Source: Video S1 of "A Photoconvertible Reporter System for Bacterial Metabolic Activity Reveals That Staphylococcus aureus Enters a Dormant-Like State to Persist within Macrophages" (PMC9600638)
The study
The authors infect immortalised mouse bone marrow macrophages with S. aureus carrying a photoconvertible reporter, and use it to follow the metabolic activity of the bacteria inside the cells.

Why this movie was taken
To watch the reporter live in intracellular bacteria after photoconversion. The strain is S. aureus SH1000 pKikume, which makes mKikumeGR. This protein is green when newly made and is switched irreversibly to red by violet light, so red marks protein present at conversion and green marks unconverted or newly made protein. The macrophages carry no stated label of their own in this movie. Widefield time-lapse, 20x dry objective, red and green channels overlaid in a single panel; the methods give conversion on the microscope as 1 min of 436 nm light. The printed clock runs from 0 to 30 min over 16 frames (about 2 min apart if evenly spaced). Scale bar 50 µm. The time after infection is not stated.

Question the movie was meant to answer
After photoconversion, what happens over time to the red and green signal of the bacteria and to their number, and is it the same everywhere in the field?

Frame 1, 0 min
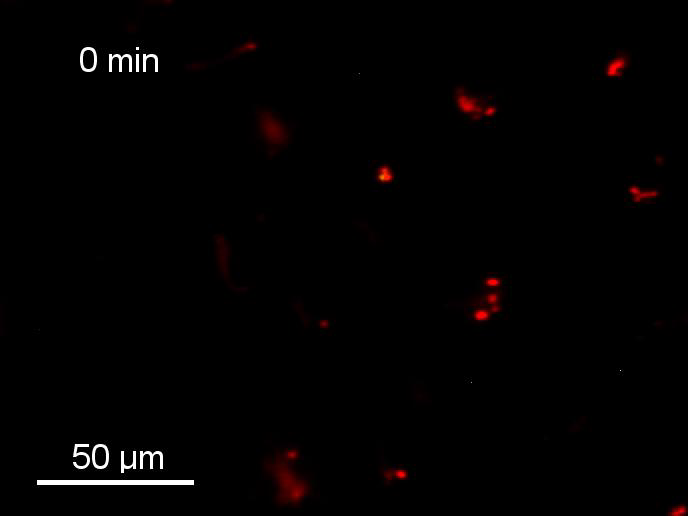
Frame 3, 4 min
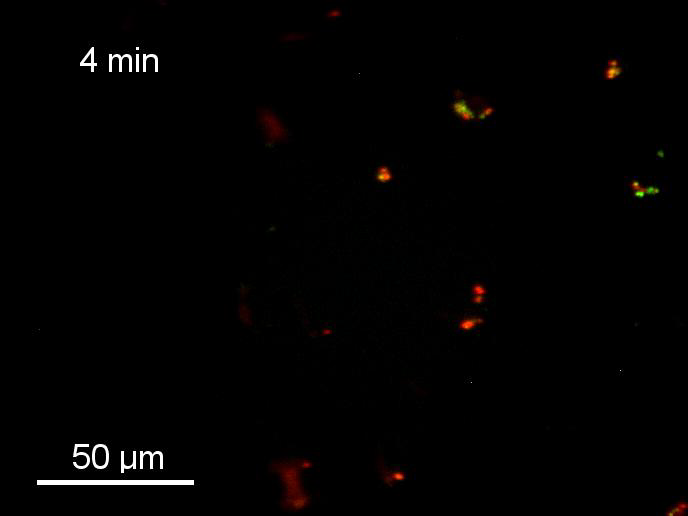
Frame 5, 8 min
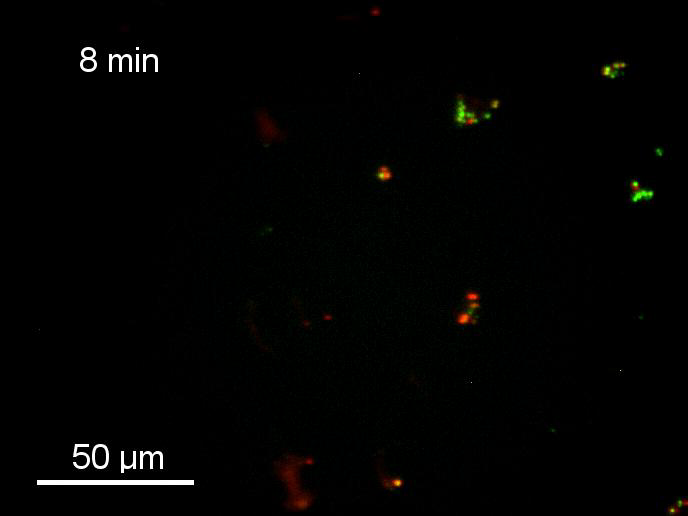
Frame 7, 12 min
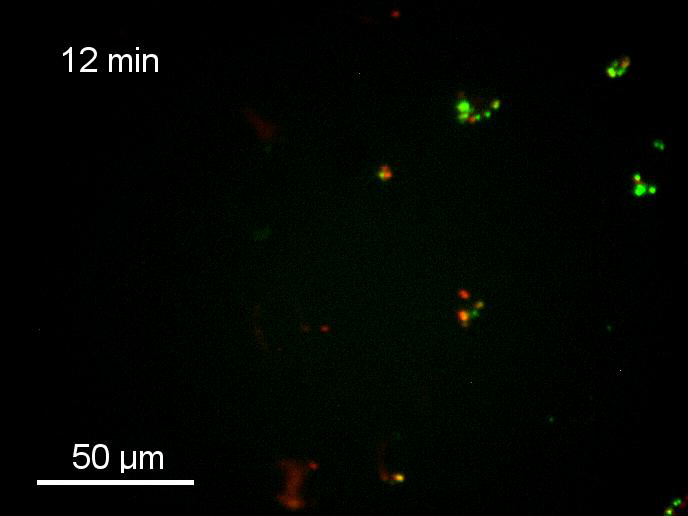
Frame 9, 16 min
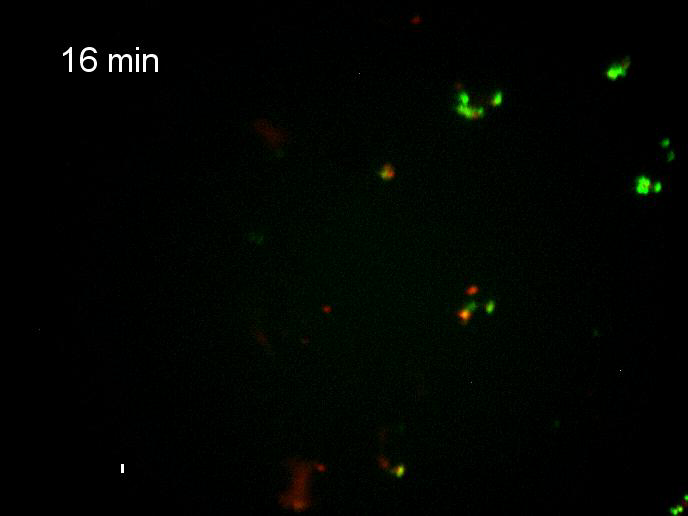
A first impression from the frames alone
Unconverted reporter returns within 2 to 4 min, faster than synthesis from scratch should allow. Frames: at 0 min these groups look fully converted. By 2 min the large upper and right-edge groups show distinct mixed foci, and by 8 min unconverted signal dominates them. Knowledge: transcription, translation and chromophore maturation together are normally slower (notes cite about 90 min for related proteins). Inference: the early rise may come from a dark pool of already translated, immature protein, from recovery out of a light-induced dark state, or from a pH rise in the bacteria. If so, the first minutes report the past or the optics, and only later gain reports current metabolism.

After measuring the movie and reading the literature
Green returns early, but the clock is disputed
Green reporter reappears in some Staphylococcus within one or two frames of being switched to red, but the paper labels the same images 2 and 4 minutes in the movie and 15 and 30 minutes in a supplementary figure, and even at the faster clock no unusual process is needed.

No translation block, killed bacteria or pre-conversion image exists here, so the cause of the early green cannot be tested. What can be tested is whether it is there, what shape it has, and whether its stated timing is secure.

It is there in three of the four groups named. The large upper, upper-right and right-edge groups have almost no green in frame 1, discrete foci in frame 2, and by frame 5 green exceeds red in most right-edge and many upper cocci, while the upper-right group is about equal. The bottom-right group starts late, with a green fraction of 0.03 in frame 2. Diffuse background does not create these foci.

The inference that this is too fast does not hold. A bacterium making reporter constantly always carries translated but immature protein, which the pulse does not convert. It keeps maturing at the pre-pulse rate, so green climbs without delay however slow maturation is; a simple model gives identical early curves for half-times of 5, 15 and 40 min. The curves are mixed. Over one common window, three of eight groups rise near-linearly, four slow down (one of them saturating), and one starts late. The slowing leaves room for a small emptying pool or a recovering dark state. Against a mainly optical cause, green and red cocci lie side by side and slow groups gained far less by frame 2. Fast groups lie further from the centre of illumination, a confound. I hold ordinary maturation plus synthesis at about 55%.

The timing is insecure. FIG S1A shows two groups of this movie at 0, 15 and 30 min. All four of its green panels fit frame 2 or frame 3 best, though one is nearly tied and one mirrored control of twelve scored as well as its true pattern. The movie prints 2 and 4 min on those frames. Fig. 2B agrees with the movie: its 10, 20 and 30 min panels fit frames 6, 11 and 16. One set of labels must be wrong by about 7.5-fold. I lean to the printed clock, about 65%, but Fig. 2B may share its time stamps, and the earlier paper on this reporter reports 60-90 min to full recovery.

The paper displays these frames and credits de novo production; passages read do not discuss maturation, and Fig. 5 adds nothing on the first minutes. So this is an already displayed recovery with a mistaken kinetic argument and an unresolved label conflict. The useful steps are to obtain the acquisition interval and to block translation before conversion.

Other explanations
These are alternatives or additions to the cause, apart from the clock question (rival 1), which can hold with any cause.

1. Wrong time labels make it look fast (about 25% that S1A spacing is right). For: 4 of 4 S1A panels fit frames 2 and 3; the earlier paper reports recovery complete by 90 min in culture and a plateau within 60 min in tissue, whereas A plateaus at printed 14-20 min. Against: Fig. 2B 10/20/30 min fit frames 6/11/16 (3 of 3); few divisions for 225 min. Movement is indecisive.

2. Light-induced dark state recovering (about 12%). For: E, D and C2 slow after 4 min; related proteins photoswitch reversibly (abstracts only). Against: A, B, F do not slow; neighbours given nearly the same light differ; the gain shared with slow groups is small. Untested.

3. Immature pool only, synthesis stopped by the pulse (about 12%). For: slowing in C2, D, E; D over the whole movie fits tau about 26 min. Against: D rises from 3121 to 63721 over the movie. Not excluded.

4. pH rise (about 6%). Against: red falls rather than rises in every group. Untested.

5. Incomplete conversion with a focus change between frames 1 and 2 (about 7%). For: frame 1 is blurred; E has green in frame 1 (top pixels 76). Against: integrated green in A-C is near zero in frame 1 and rises for many frames.

6. Light-dose or phototoxicity gradient (about 8% as main driver of which groups are fast). Fast groups lie away from the field centre. Green fraction v radius: rho 0.16 (p 0.45), 0.45 (0.025), 0.37 (0.07), 0.44 (0.018) in frames 2-5. It does not explain neighbour differences.

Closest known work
Nearest other paper opened: PMC6450975 (part read). Same reporter in S. aureus; green returns in dividing bacteria while non-dividing ones stay red; complete within 90 min in culture, plateau within 60 min in tissue; division-incompetent but active bacteria recover less. Differs: the text I read does not analyse the first minutes or an immature pool.
PMC9600638 (source, passages opened): same cells and recovery; does not mention, in what I read, the label conflict between Video S1 and FIG S1A.
PMC12267110 (passages): maturation of mEos-type photoconvertible proteins in E. coli after stopping translation; abstract says slow maturation may hamper pulse-chase. Different protein and organism.
PMC2592542 (passages): mKikGR; blinking described; no maturation time in what was returned.
PMC8938947 and PMC6678895 (abstracts only): maturation in yeast; photoswitching of SAASoti.
Left as new: only the time-label conflict and the per-group early curves of this one movie; neither is a biological discovery.

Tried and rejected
- First boxes misplaced; remeasured.
- My first version claimed no fast phase and no lag from A and B only. The same window for all 8 groups shows near-linear rise in 3, slowing in 4 and a late start in 1, so that claim is narrowed and the best explanation lowered from 70% to 55%.
- AICc in short windows: too few points to be decisive.
- Background or gain drift as the cause of the early foci: rejected, background 0-1 grey level around A-C in frames 1-5.
- S1A pattern null: mirrored and flipped patterns fit poorly in 11 of 12 cases; one scored as high as its true pattern (0.34, at frame 8), so the A '30 min' match is weaker alone.
- Radius as sole driver: p below 0.05 in 2 of 4 frames; kept as confound.
- Deciding the clock from motion or area: inconclusive.
- Spot coordinates from figures were read by eye.
- Group F after frame 13 leaves its box. Red loss not interpreted (haze fades too, black clipped).

